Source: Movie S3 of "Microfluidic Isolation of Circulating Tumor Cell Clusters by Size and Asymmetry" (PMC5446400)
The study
The authors build a continuous-flow chip to sort clusters of circulating tumour cells (CTCs) using deterministic lateral displacement, in which rows of pillars, each row slightly shifted, can bump particles sideways. They test how pillar shape and channel height affect sorting. The cells are cultured CTCs from patients with breast cancer.

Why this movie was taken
It belongs to the description of how pillar shape affects small clusters. It shows standard cylindrical pillars in a device with a 30 µm ceiling; other movies show custom asymmetric pillars at the same height. Greyscale transmitted-light view, one panel; no marker is described for it. The circles are the pillars. The left exit stream is Waste. Development devices had a nominal critical diameter of 30 µm, with pillars 50 µm wide and lateral gaps of 63 µm. The fluid is not stated for this movie (probably buffer). Frame rate, flow rate and time scale are not given; no scale bar or clock is visible in the frames supplied.

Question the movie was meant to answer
How does a small CTC cluster move and orient as it passes through cylindrical pillars in a 30 µm high device, and which exit stream does it enter?

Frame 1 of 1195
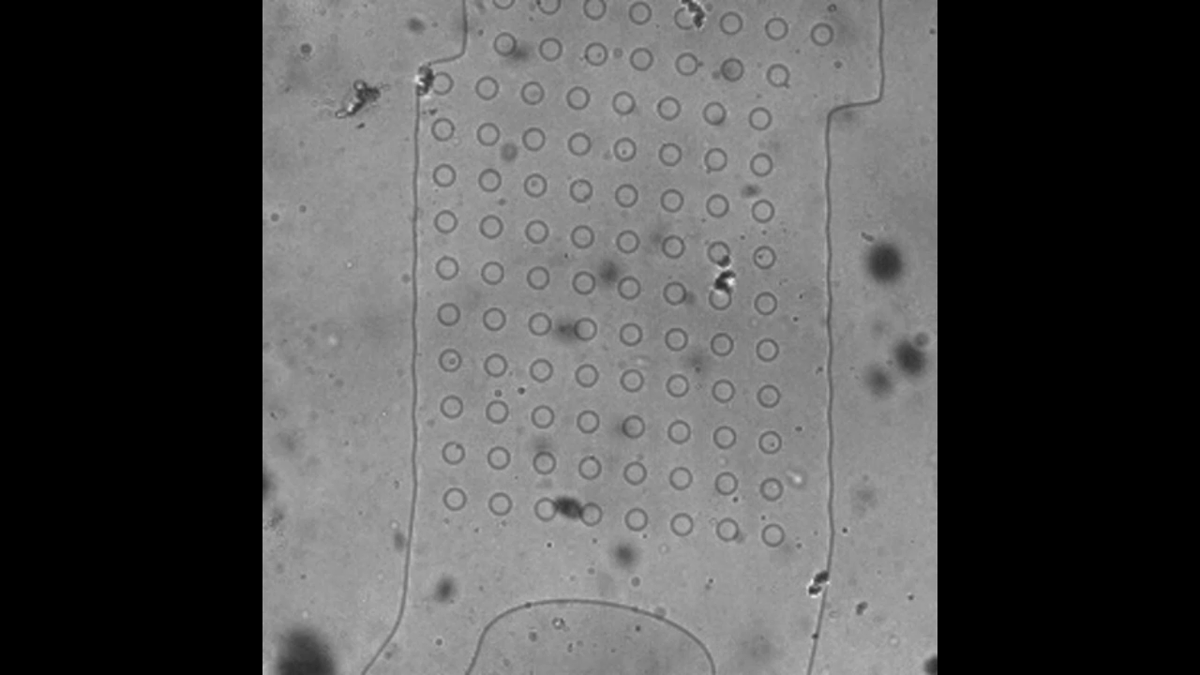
A small CTC cluster is a few tumour cells held together by cell-cell adhesion; in other work, clusters seed metastases more efficiently than single cells [PMC12165839]. Its shape makes it hard to sort, because a pair is about one cell wide across its short axis but twice that along its long axis. In deterministic lateral displacement, a particle whose effective radius keeps its centre out of the thin stream beside each pillar is bumped along the shifted rows, while a smaller one zigzags with the flow. For a cluster, that effective size depends on its orientation and deformability. The 30 µm ceiling should limit how far it can tilt out of plane, and the movie asks whether round pillars then displace it or let it slip into Waste, the left exit.

Here the last rows of the array open onto a divider that splits the two exits. The best candidate for the cluster is a beaded chain entering at the upstream edge of view: several cell-sized lobes, about 20 µm across, curve over a top-row pillar on the side away from Waste, with the tail still out of view. Other irregular clumps, between pillars and along the walls, are of unknown identity. Two small round bodies, each roughly 15 µm across, lie between pillars on the Waste side of the array and could be single cells or debris. One frame cannot show flow, attachment or rotation.

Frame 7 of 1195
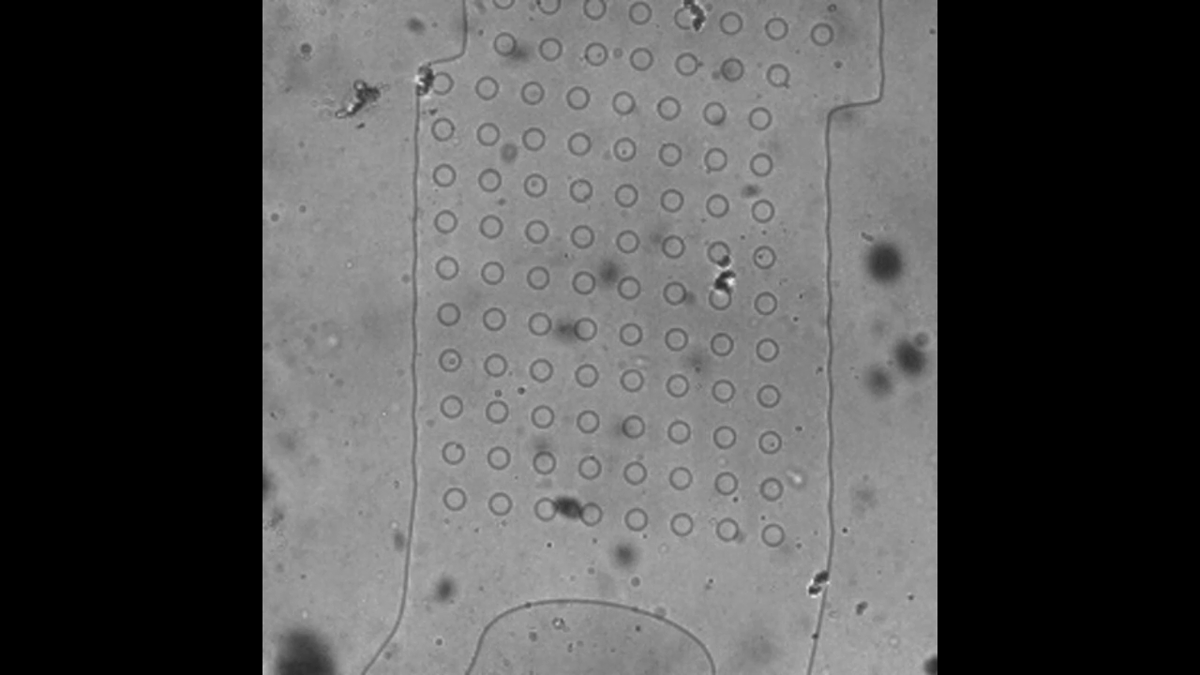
The beaded chain on the top-row pillar is very probably the tumour cell cluster, and it is already moving into view. Over these few frames its leading cells slide roughly 5–10 µm along the pillar's flank on the side away from Waste, and a little more of its tail enters behind them. The clumps elsewhere do not move, so this is displacement of the chain itself. Its lobes advance together, which suggests cells joined by adhesion and carried as one body.

This is the first evidence of flow, directed toward the exits. The two small round bodies hold their positions and spacing; since fluid is moving, they are unlikely to be freely suspended cells, and are more probably attached cells, or debris on or outside the channel. The chain is bent around the pillar, its leading end pointing slightly away from Waste, so it is either in contact or following fluid close to the surface. The interval is too short to show rotation or which way it will be sorted.

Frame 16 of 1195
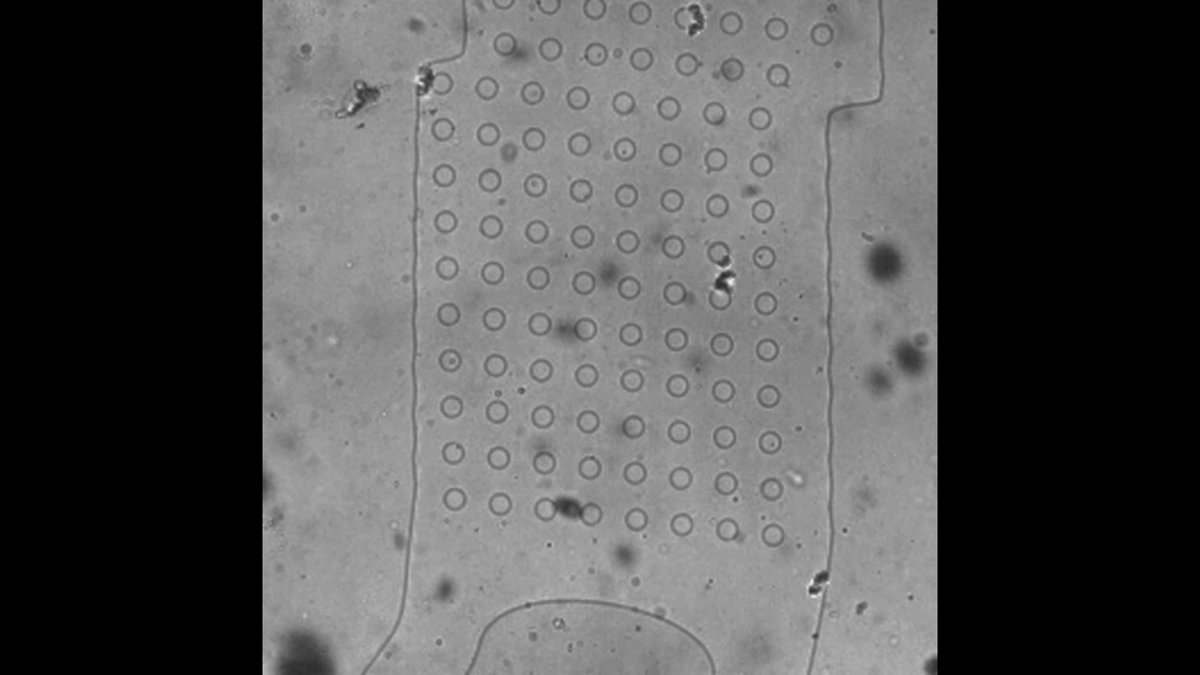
The tumour cell cluster keeps sliding around its first pillar, and its whole length is now coming into view. The leading cells advance about another 10 µm and begin to curl in behind the pillar, toward the Waste side, while the trailing cells still drape over its upstream shoulder. The chain is bent around the round surface without separating, so its cell-cell contacts already tolerate bending.

Fluid converging behind the pillar is probably drawing the leading cells inward, with slower fluid near the surface, or light contact, holding back the rest. The two small round bodies between the pillars, and the clumps lower in the array and along the walls, again keep their places, which strengthens the view that they are fixed. The cluster is on the side of this pillar away from Waste, where a bumped particle would be, but one pillar does not tell bumping from zigzagging.

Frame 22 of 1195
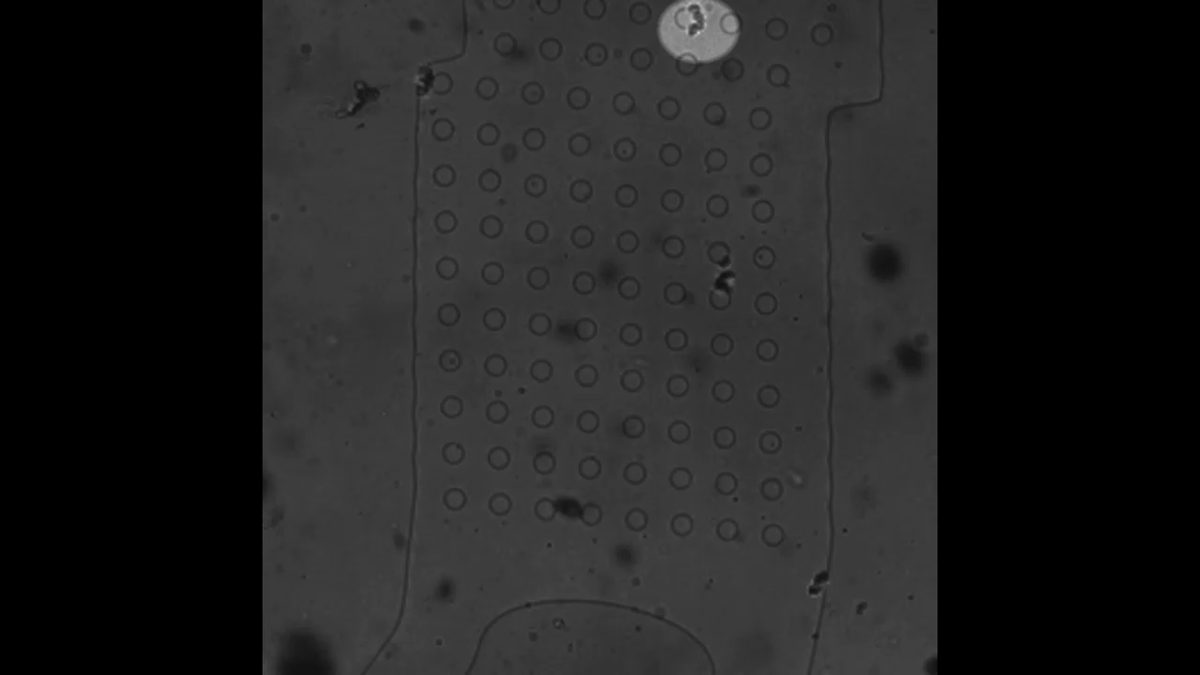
The tumour cell cluster has just been pointed out by the authors: the bright oval around the chain on the top-row pillar, with everything else dimmed, is an editing highlight and reports no fluorescence or cell response. Just before it appears, the cluster creeps a few micrometres further round the pillar's flank, so that its leading cells curl in behind the pillar toward the Waste side.

The cluster now lies wholly in view, about 80 µm from end to end, as a bent chain of several lobes wrapped along the side of the pillar away from Waste. That is long for a small cluster, but it is only about one cell, some 20 µm, wide. The two small round bodies and the lodged clumps have not moved. The image itself stops changing around the highlight, so the stillness that follows says nothing about adhesion or flow. Orientation and exit are still to be decided.

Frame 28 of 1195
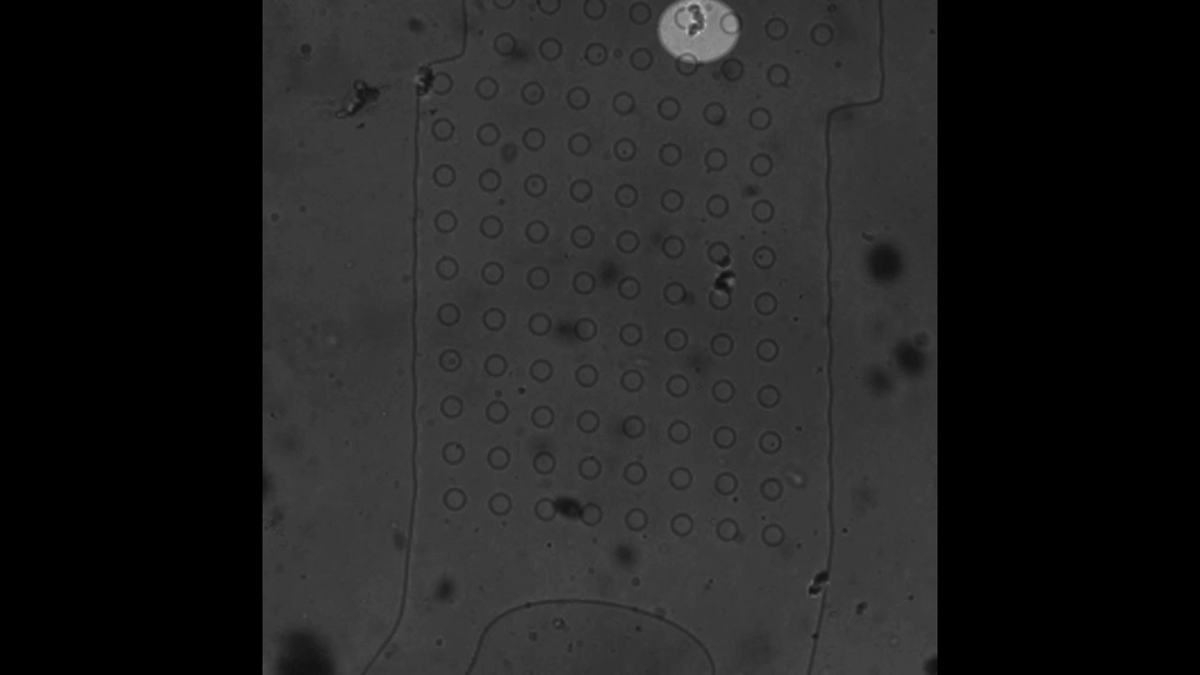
The cluster shows no biological change over this interval, because the recording is held still while the authors point it out. The highlighted chain keeps the same outline and the same place against the pillar, and the small round bodies and lodged clumps are equally unchanged.

This stillness is no evidence of adhesion or of stopped flow: a held image freezes a suspended cluster as completely as an attached one. What the pause does show clearly is the cluster's shape at the start of its passage, a chain of several lobes lying nearly along the flow on the side of the pillar away from Waste, with its leading cells bent in behind the pillar. The useful test comes when the recording resumes: a cluster carried by flow should leave the pillar, and lodged material should stay.

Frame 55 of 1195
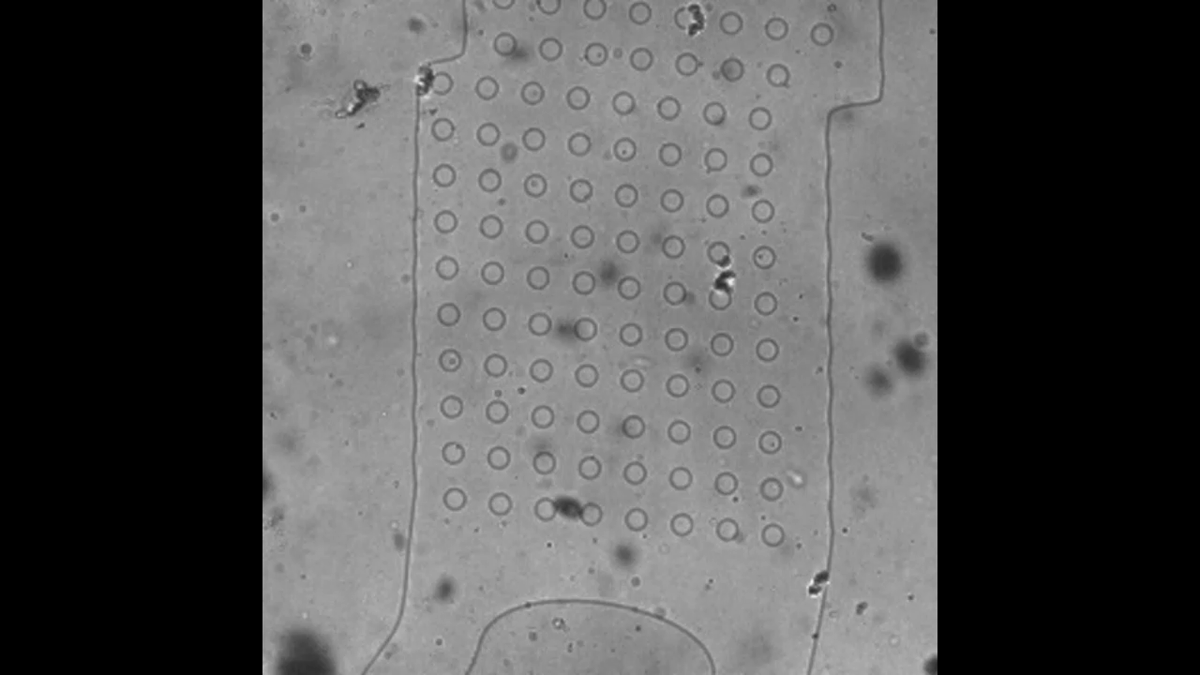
The tumour cell cluster has not advanced, because the image stays held until the highlight clears at about this frame. The chain has the same outline and position as just before the pause, still wrapped along the side of the top-row pillar away from Waste, with its leading cells bent in behind it.

No new stretch of its passage has been shown, so the apparent stillness favours neither lodging nor slow flow. The slide seen before the pause remains the better evidence, and it fits a cluster carried past the pillar. The return to normal brightness reports no change in any cell. The cluster lies on the displaced side of its first pillar, and how it leaves that pillar will start to show whether it keeps its displacement.

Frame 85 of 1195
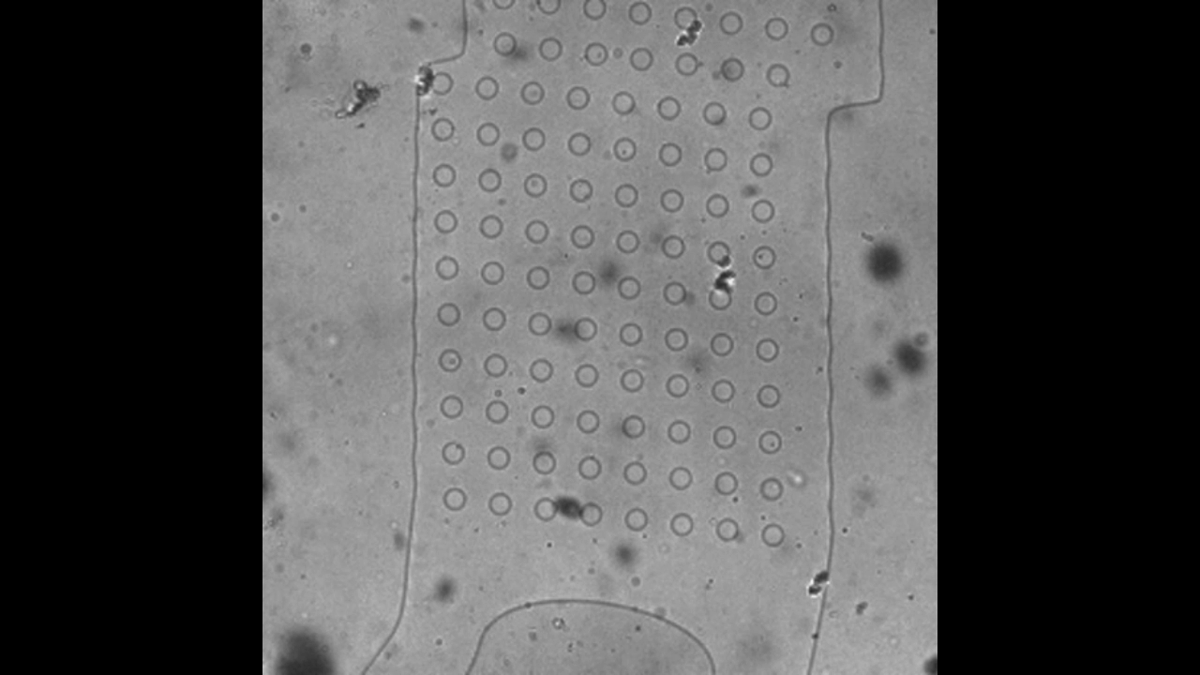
The tumour cell cluster resumes its passage and leaves its first round pillar. It slides from the pillar's flank to its downstream side, travelling roughly 35–40 µm, while the other clumps and the two small round bodies stay fixed, so fluid is carrying it toward the exits.

The cluster turns as it moves: its long axis, nearly parallel to the flow before, tilts by some 30–40° so that the leading end points toward the Waste side. Its lobes stay together, so cell-cell contacts are holding. Probably fluid closing in behind the pillar draws the leading cells inward while slower fluid, or contact, holds back the trailing cells.

The cluster now lies almost in line with the next pillar downstream. Which side of that pillar it takes should show whether it is bumped or zigzags toward Waste; its leftward drift alone does not settle this.

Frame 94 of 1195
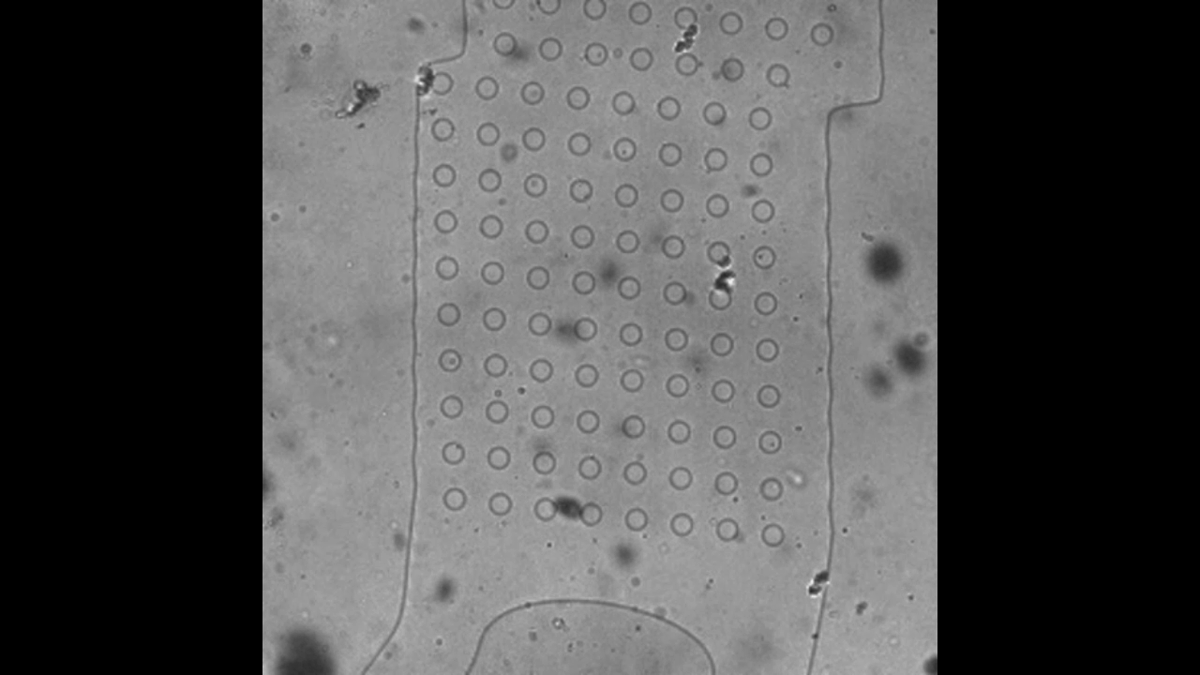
The tumour cell cluster is being carried across the gap behind its pillar toward the next one. It advances steadily by roughly 15–20 µm, drifting slightly toward the Waste side, while the lodged clumps and the two small round bodies stay still. This continued movement strengthens the view that it is suspended and carried by flow.

The cluster keeps its oblique posture, leading end toward Waste, with at most a slight turn back toward the flow. Its lobes remain joined, so the cell-cell contacts tolerate the shear here. Near-uniform flow in the open gap would probably translate the cluster more than rotate it.

The leading cells now lie almost at the next pillar, just on the Waste side of its centre, with trailing cells on the opposite side. Passing on the Waste side would fit a zigzag step, because the columns lean away from Waste downstream. The cluster has not passed yet, and contact could still pivot it either way.

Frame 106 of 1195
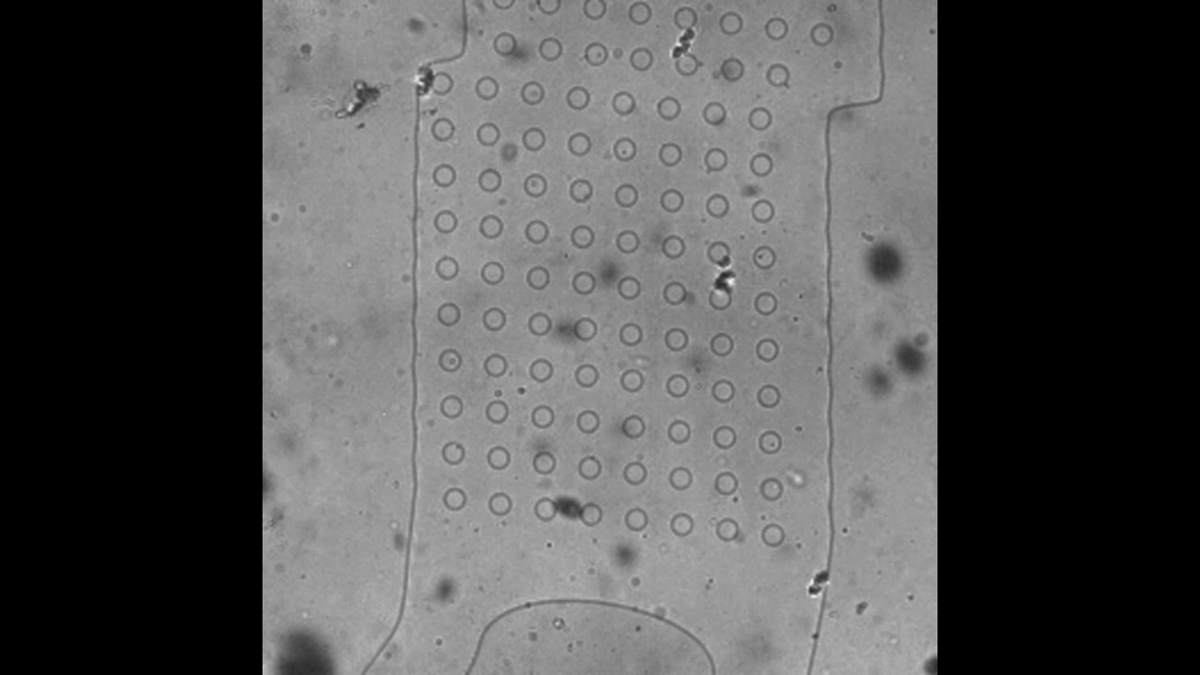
The tumour cell cluster is now starting round the Waste side of the next pillar. It advances steadily by roughly 15 µm and shifts several micrometres toward Waste, bringing its leading cells to the pillar's upstream shoulder on that side, while its trailing cells still lie roughly in line with the pillar's centre. Flow dividing ahead of the pillar is probably drawing the leading cells into the Waste-side gap, with the joined trailing cells following.

This favours the zigzag step over bumping, which would have kept the cluster on the side away from Waste. Its oblique posture is almost unchanged, so a narrower profile than its roughly 85 µm length may be meeting the pillar, probably making its effective size small enough to slip through. Contact cannot be confirmed, and there is no clear pivot or separation of cells. The step is not complete: the trailing cells must still clear the pillar, and one step does not settle the exit.

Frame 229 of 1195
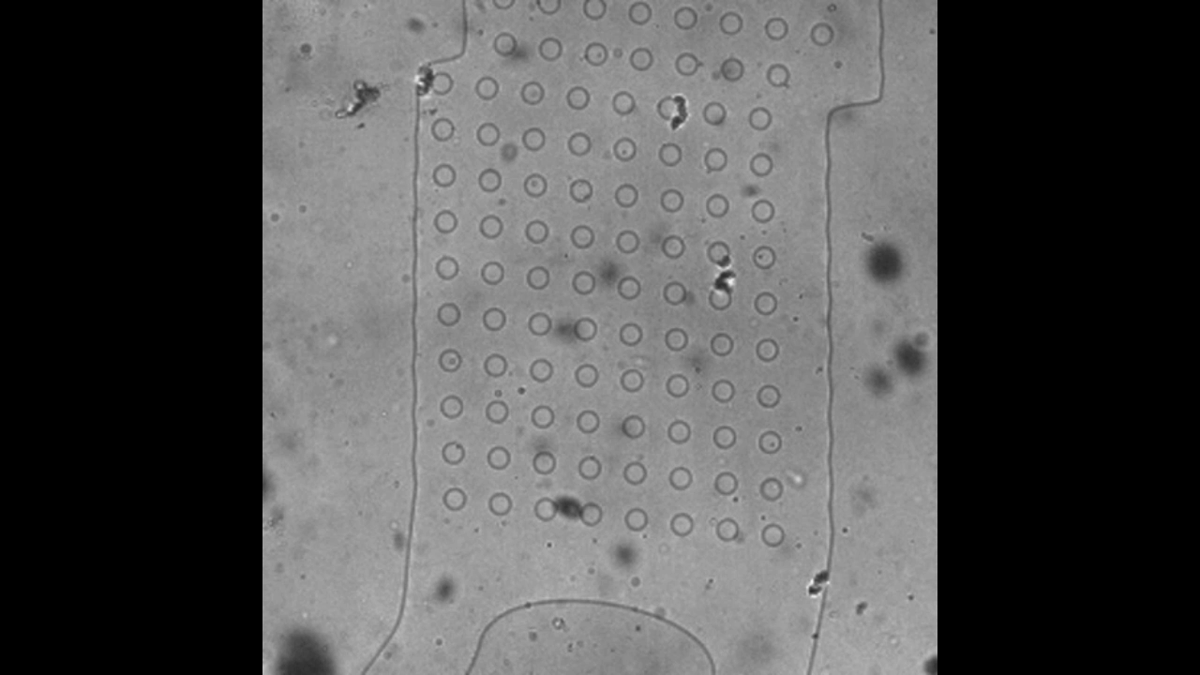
The tumour cell cluster completes its first zigzag step and is then bumped at the next pillar. It slides fully round the Waste side of the pillar it was approaching. That pillar continues the column of the top-row pillar, which the cluster had passed on the other side, so it has crossed a column. The next row is offset toward Waste, which puts the cluster above a new pillar, and it now rides round that one on the side away from Waste. It travels about 170 µm in all, while the lodged clumps stay fixed.

Its oblique posture reverses on the way: as it rounds the first pillar its leading cells curl in behind it, away from Waste, and it stays tilted that way over the next pillar's upstream shoulder before swinging nearly parallel to the flow along the flank. Its leading cells then start to curl in behind again. The chain bends around each round surface without separating, so the cell-cell contacts are probably acting as flexible hinges. Flow diverging ahead of a pillar and converging behind it probably drives these turns, perhaps with contact slowing the inner cells.

With one step lost and one bump gained, partly because of the offset between array sections, the exit is undecided.

